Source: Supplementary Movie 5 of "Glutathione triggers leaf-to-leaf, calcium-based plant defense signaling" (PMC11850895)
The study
The authors wound one leaf of young Arabidopsis thaliana plants, or apply small molecules such as glutathione (GSH) or glutamate to its cut edge, and follow cytosolic calcium across the whole plant. They also test mutants in glutamate receptor-like (GLR) channel genes.

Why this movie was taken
It is one of a set in which the same GSH treatment is given to plants with normal GLR genes, to a glr3.3 mutant and to a glr3.6 mutant. This one is the glr3.6 mutant (made by CRISPR/Cas9). The plant expresses the calcium sensor GCaMP3 (green, brighter when cytosolic calcium rises). Single panel: a whole plant grown on a plate, seen under an epifluorescence stereomicroscope. The white arrow marks leaf 1, which was cut beforehand and left to recover for about 30 min; 5 µl of 100 mM GSH is put on its cut edge at 0 s. One image every 2 s; the printed clock runs from 0 to 600 s. No scale bar is seen in the frames supplied.

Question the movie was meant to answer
In a plant lacking GLR3.6, what does calcium do in the treated leaf and in the rest of the plant after GSH is applied, where and when?

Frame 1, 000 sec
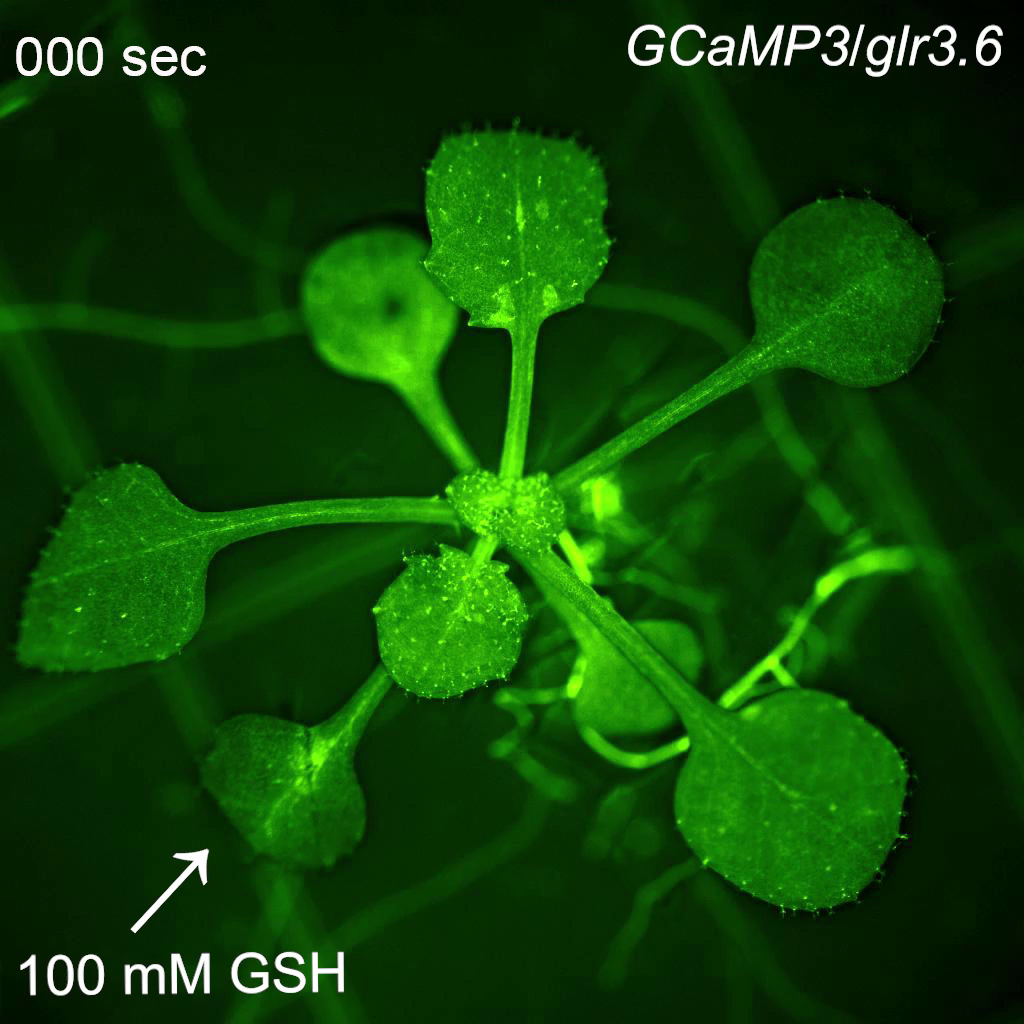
This Arabidopsis rosette is close to calcium rest, its leaves joined through their petioles and the crown by a continuous vascular network. Plant cells keep cytosolic calcium near 100 nM by pumping it into the apoplast, vacuole and ER, so opening channels produces a steep rise that GCaMP3 reports. In other work, wounding releases glutamate into the apoplast and GLR channels help carry calcium and electrical signals along the veins to distant leaves. GLR3.3 has been mapped mainly to phloem and GLR3.6 to xylem contact cells, and GSH can also act as a GLR agonist. Applying GSH to a leaf already cut and rested separates the chemical cue from fresh damage, and removing GLR3.6 asks whether GLR3.3 and other channels can still start and spread the signal.

The untreated blades show an even, dim signal with only faint midribs, and no front is evident. The brighter young leaves and crown probably reflect denser, reporter-rich tissue, and the bright root segments may too, since one frame cannot separate expression from calcium. In leaf 1 the blade is dim, but the midrib and its junction with the petiole are brighter, possibly calcium left from the cut or an early response to GSH; later frames must decide.

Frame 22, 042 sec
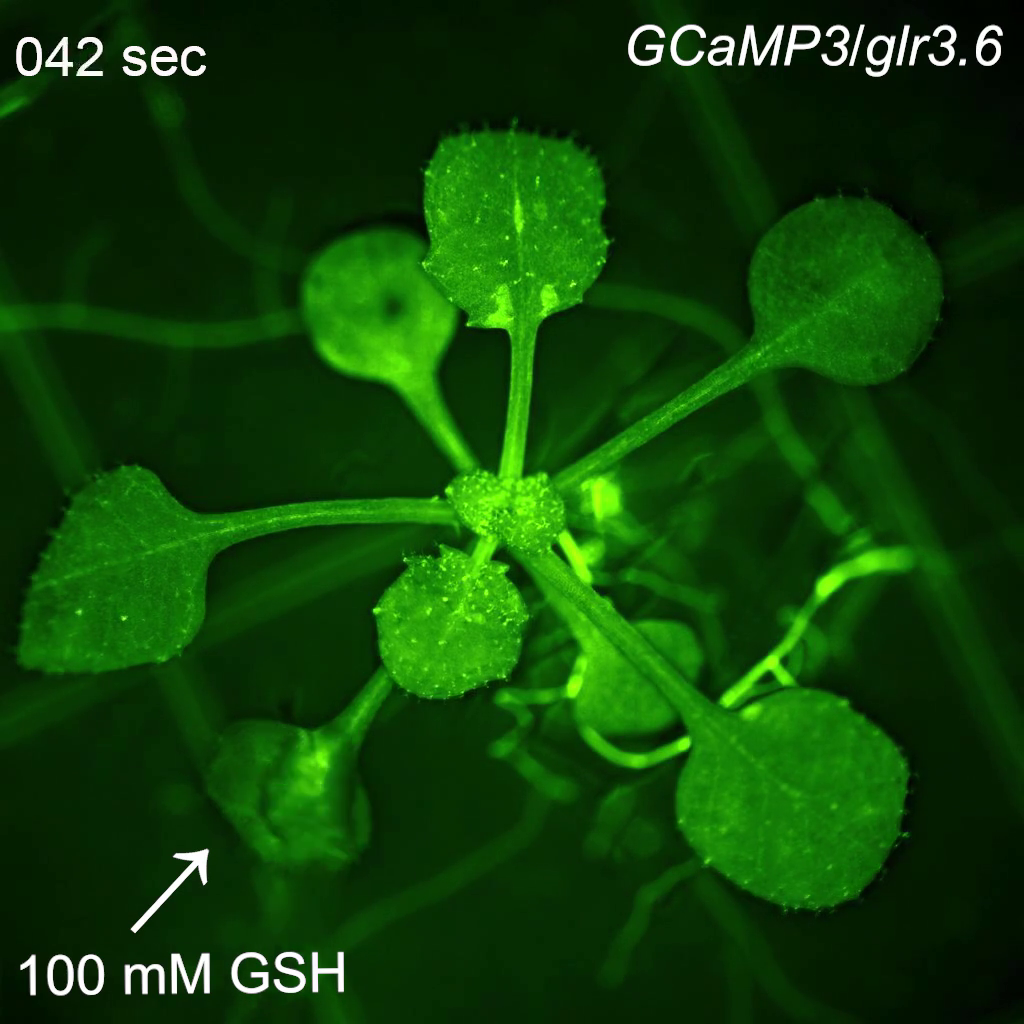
The plant stays at calcium rest until the GSH seems to reach leaf 1, which happens only between about 36 and 42 s, when the blade suddenly looks warped under what is probably the liquid drop. Up to then the midrib and petiole junction keep a steady signal, so the earlier suggestion of an early GSH response there looks wrong: that brightness predates contact, and is either calcium left from the cut or simply reporter-rich veins. Response delays should therefore be counted from about 40 s, not from 0 s.

The patch near the leaf base now looks broader, but the drop bends light there, so a calcium rise cannot yet be claimed. GSH probably still has to enter through the cut edge and diffuse through the apoplast to reach GLR3.3 or other channels in vein cells. Leaf 1's petiole, the crown and the other leaves show no rise, so no long-distance signal is visible yet.

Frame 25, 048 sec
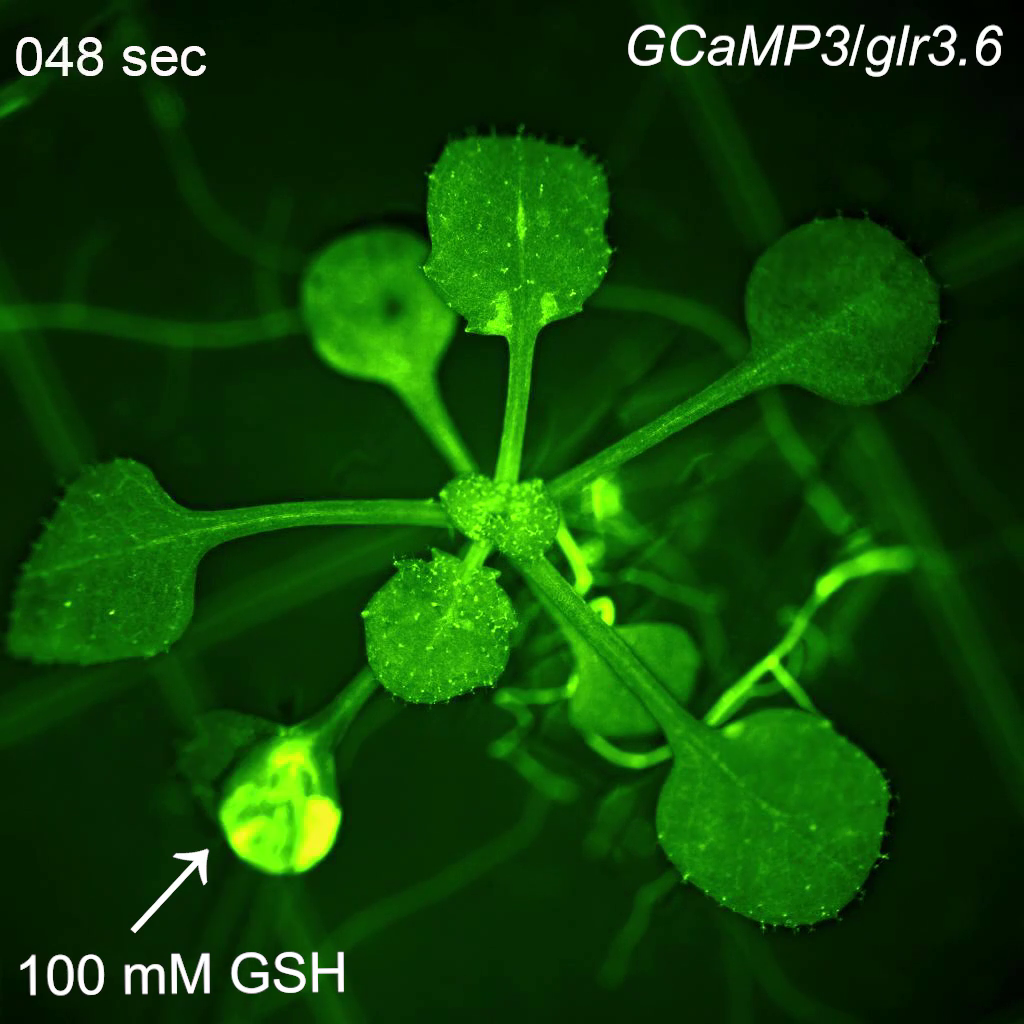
Leaf 1 now mounts a strong local calcium response, so GLR3.6 is not needed to start one. By 44 s, GCaMP3 has jumped across the distal wetted blade and brightened at the midrib base, and by 48 s it is intense across much of the wetted area. The drop distorts shape and may concentrate light, but the same wet blade was dim at 42 s, so lensing alone is unlikely to explain the rise.

The response follows apparent contact within seconds, too fast for slow GSH diffusion through the whole blade. Solution probably reaches many cells directly or is drawn in at the cut, opening GLR3.3 or other calcium channels. Touch is a real alternative: the whole rosette is jolted as the drop lands, shifting a neighbouring leaf by about a tenth of its width. Acidity or osmotic stress from the concentrated drop could also contribute, since no control is shown here.

The blade flank outside the bright zone stays dim, and neither leaf 1's petiole, the crown nor the other leaves clearly brighten. The signal has therefore not visibly left the treated blade.

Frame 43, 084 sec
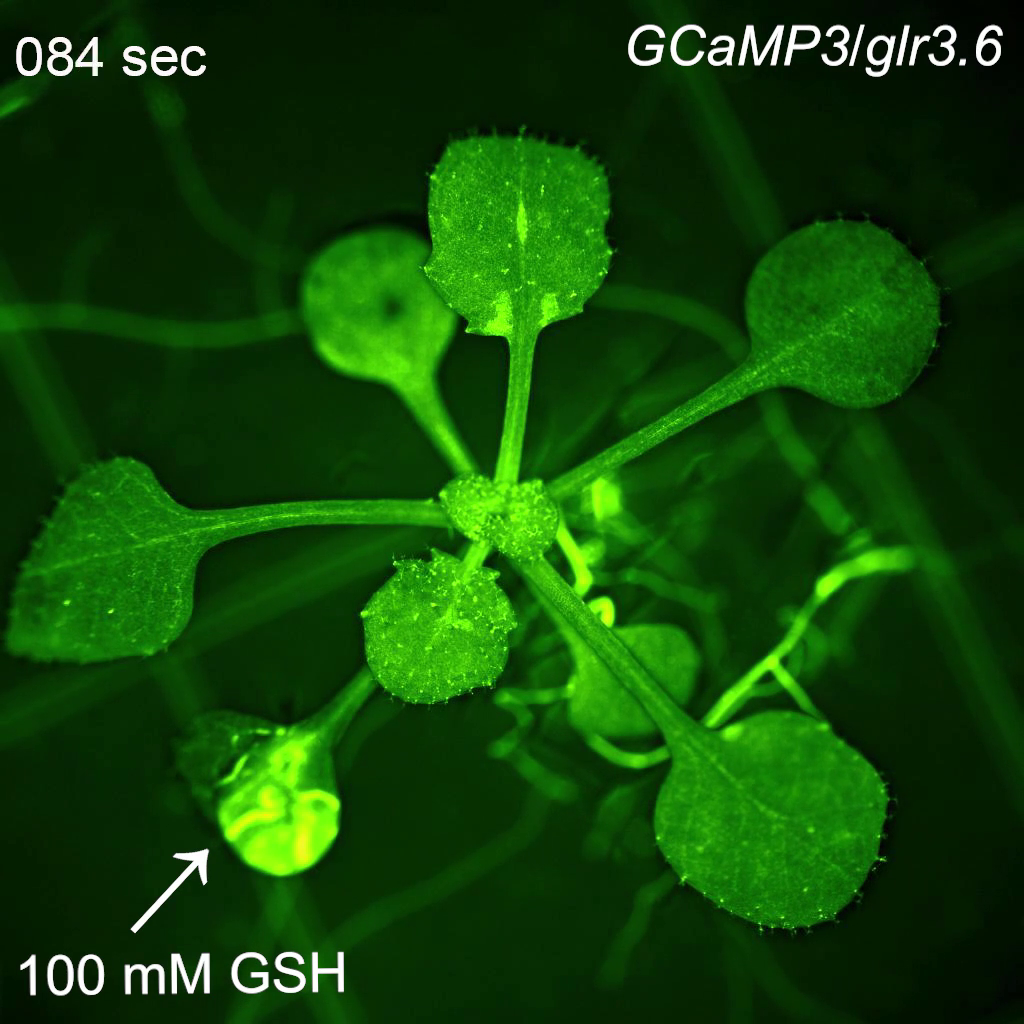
Leaf 1's calcium response peaks and begins to recover, while a weaker, slower response seems to start in its drier flank. GCaMP3 fills the distal wetted blade and appears close to saturation at 54 s, then falls between 60 and 66 s into uneven bands that are still bright at 84 s. Such a transient fits channels closing or desensitizing while pumps return calcium to the apoplast and stores. The persisting bands may be cells still exposed to GSH, though the drop distorts their outline and could redistribute the light.

From about 72 s, thin bright streaks appear in the previously dim flank and lengthen by 84 s. They are probably small veins or cut-edge cells joining in, as GSH or a signal from the treated cells reaches them, but light caught at the drop's rim is possible.

Leaf 1's petiole, the crown and the other leaves still show no clear rise about 40 s after contact. In wild-type plants, wound signals often reach connected leaves within one to two minutes, so this absence is not yet decisive.

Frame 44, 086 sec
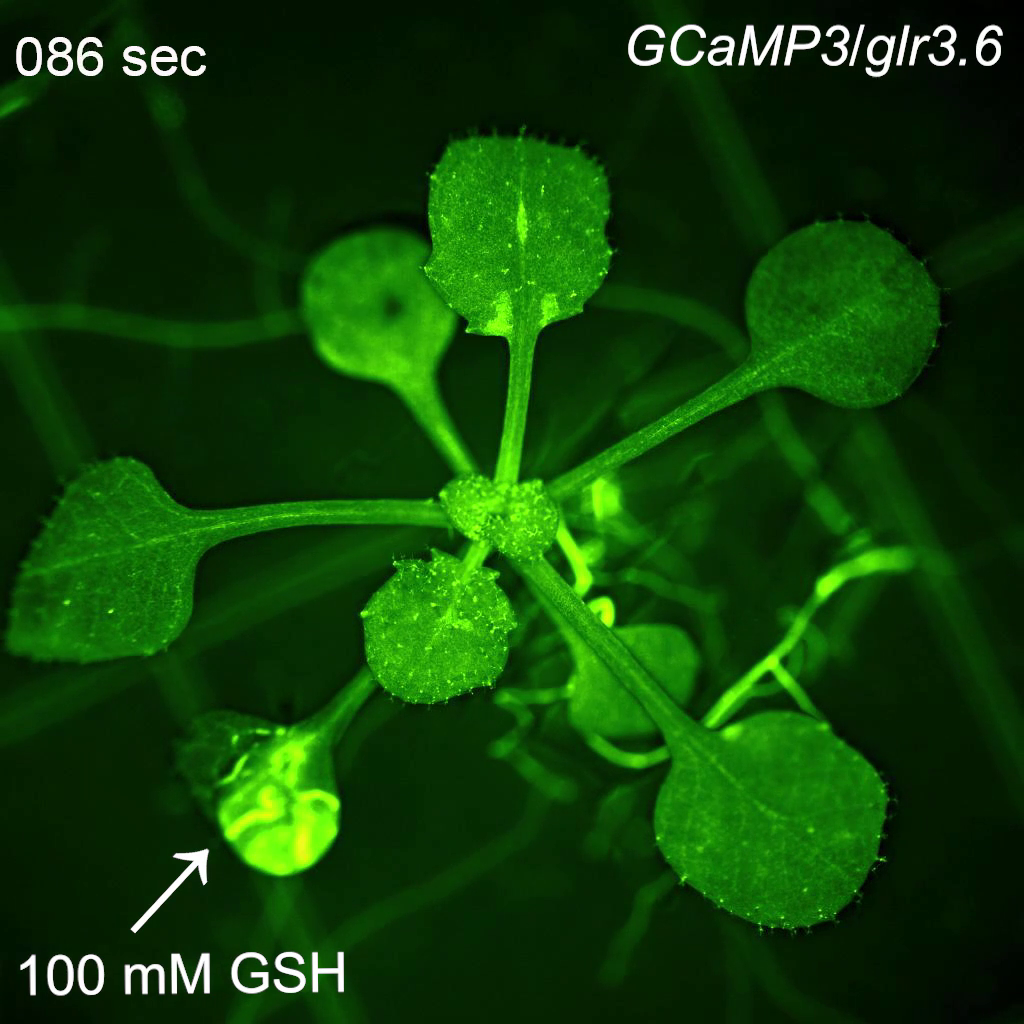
The plant outside leaf 1 stays at calcium rest over these two seconds, about 45 s after GSH contact. The crown, the petioles joined to it and the young leaves hold the same GCaMP3 pattern. The bright patches at the base and midrib of one young leaf are also unchanged, so they look more like standing reporter-rich tissue or sustained local calcium than an arriving wave.

In leaf 1, the wetted blade keeps its bright bands and the flank streaks persist without a clear advance. Calcium entry and removal are probably close to balance there, with GSH still present, although near-saturated signal could hide small changes. No front is visible in the exposed part of leaf 1's petiole. The response therefore still looks confined to the treated blade, but two seconds is too short to show that losing GLR3.6 blocks export rather than delays it.

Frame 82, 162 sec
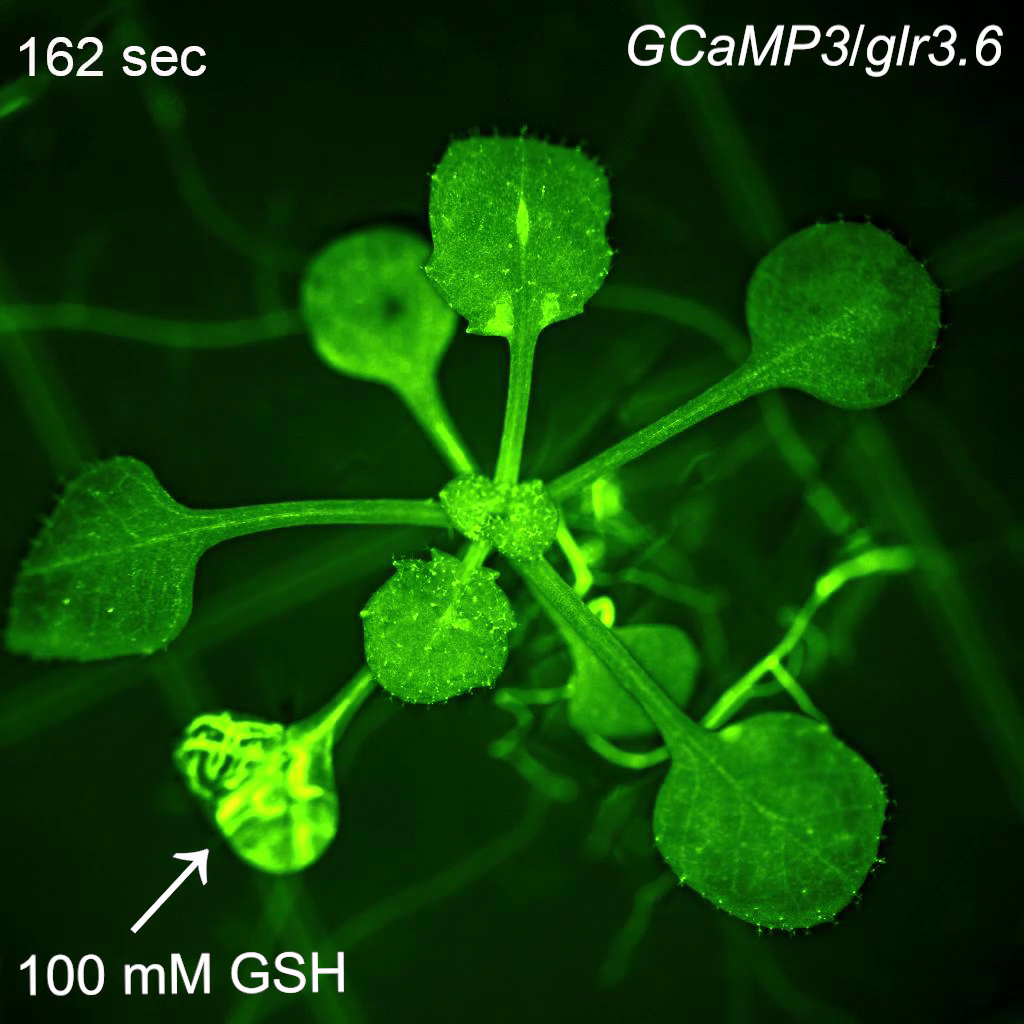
Leaf 1 now carries the calcium response through its veins and into its petiole, so export does not require GLR3.6. The flank's scattered streaks lengthen and join into a branching network reaching the outer margin by about 124-136 s, while the tissue between stays darker. That makes the drop-rim explanation unlikely for most of them, although liquid may still distort their paths. The midrib base then brightens, and from about 124 to 162 s GCaMP3 rises along the petiole toward the crown, in order from blade to crown, as far as the overlapping young leaf.

This slow, vein-centred spread fits GSH, or glutamate from responding cells, moving through the vein apoplast and opening GLR3.3 or other channels; a cell-to-cell relay is also possible. The treated blade as a whole stays bright, suggesting continued stimulation, although its wetted tip has dimmed by roughly a quarter.

The other leaves look at most faintly and evenly brighter, with no front emerging from the crown, so about two minutes after contact systemic arrival is not established.

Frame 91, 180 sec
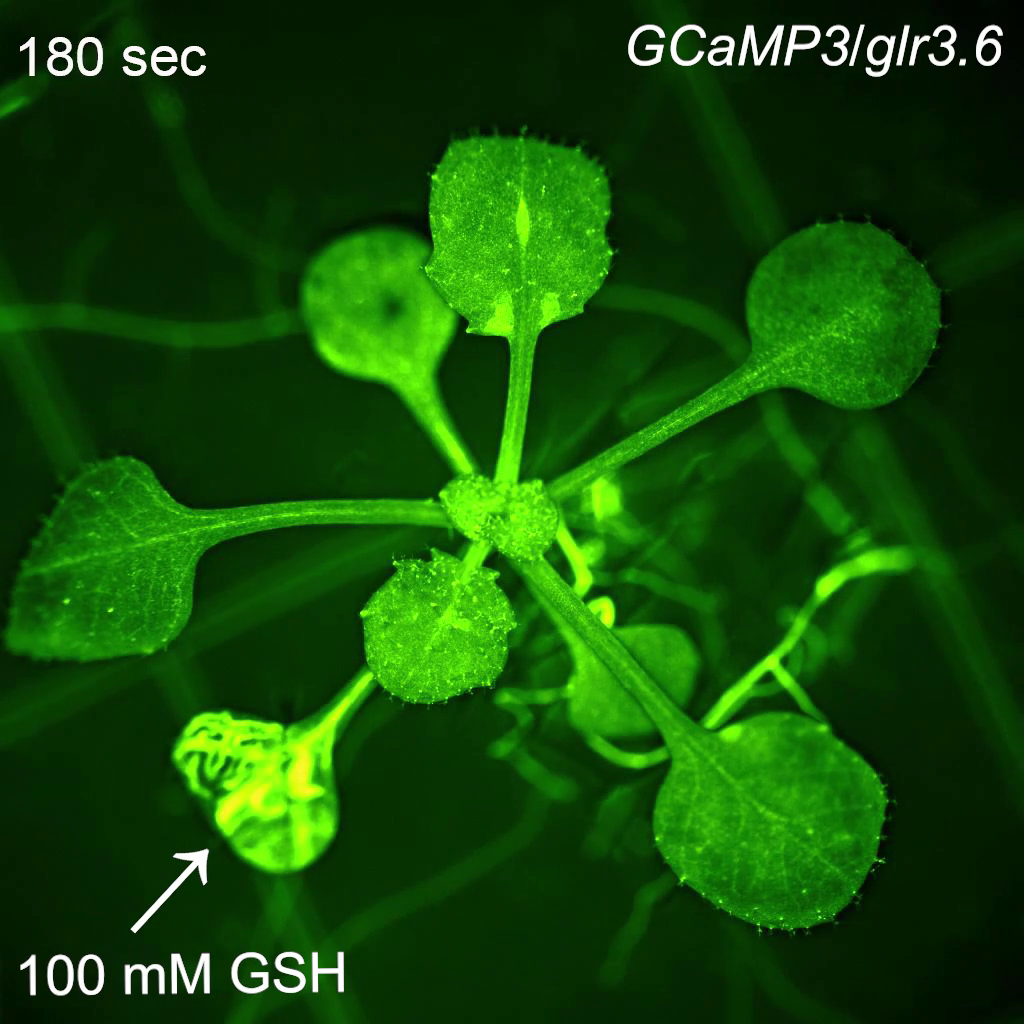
Leaf 1 keeps raising calcium along its export route rather than passing on a brief pulse. GCaMP3 gradually strengthens at the midrib base and along the centre of the exposed petiole, while the treated blade stays bright and its vein-like flank network persists. This build-up behind the leading edge suggests that vein cells are still being stimulated, probably by GSH or released glutamate continuing to arrive through the apoplast. GLR3.3 could carry part of this calcium entry without GLR3.6, but the movie does not identify the channel.

The young leaf hides the next stretch of petiole, so the front could have advanced toward the crown unseen. The crown and the petioles joined to it show no distinct new rise, and the young leaf's midrib patch holds its earlier pattern. About 140 s after contact, export into the petiole is therefore still clear, but arrival in other leaves is not. That could reflect delay, weakening along the path or a block near the crown; a matched plant with normal GLR genes is needed to attribute any of these to losing GLR3.6.

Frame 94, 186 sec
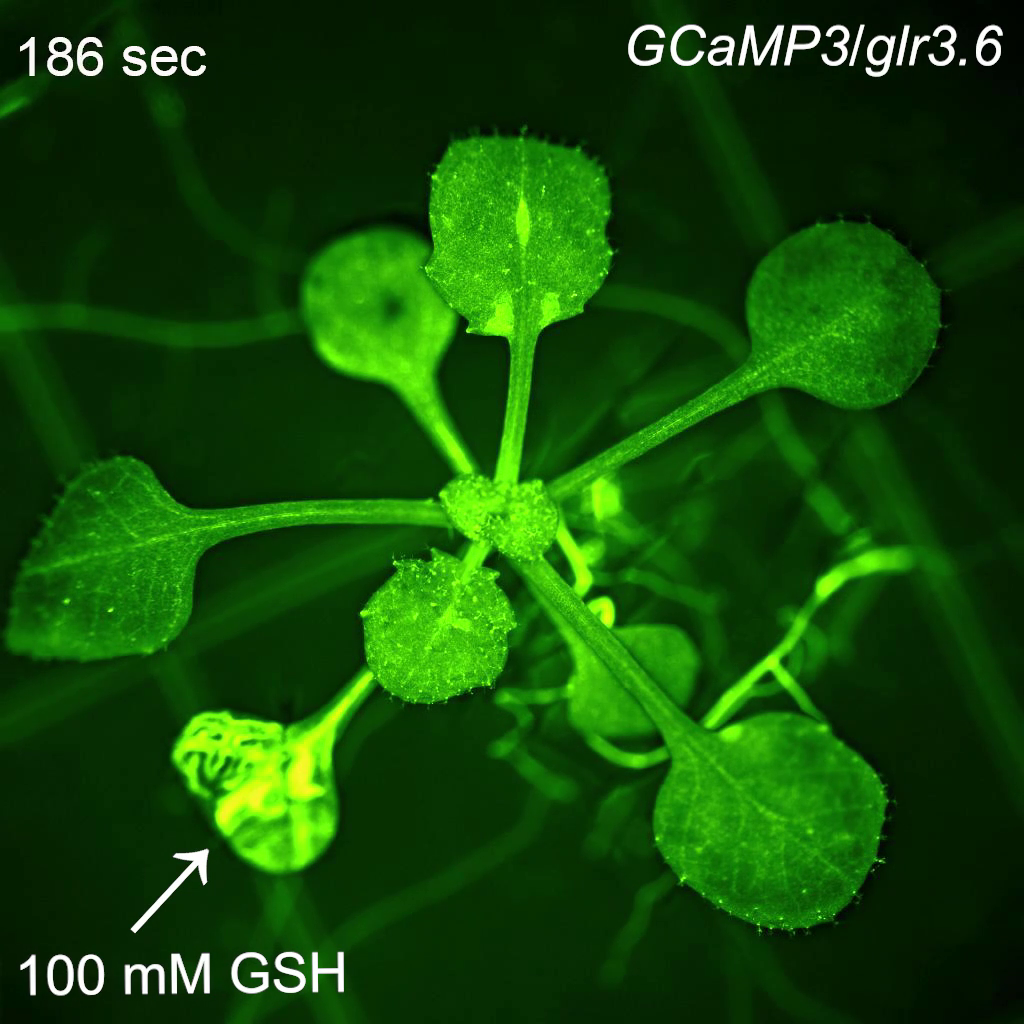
The plant holds its divided state over these six seconds: leaf 1 keeps a sustained calcium response, while the rest of the rosette shows no new rise. In leaf 1 the wetted blade, the vein-like flank network and the midrib base stay bright, and GCaMP3 remains high along the exposed petiole up to the overlapping young leaf. Continued GSH supply probably keeps entry close to the rate at which pumps remove calcium, although near-saturated signal could hide small changes in the blade.

The crown, where the leaf vascular traces meet, is the informative place to look, and neither it nor the petioles joined to it brighten in sequence. The young leaves' bright patches also hold steady. About 145 s after contact, no calcium front has visibly passed from leaf 1 into a neighbouring leaf, but six seconds is too short to separate a slow front, perhaps under the young leaf, from one that has stalled.

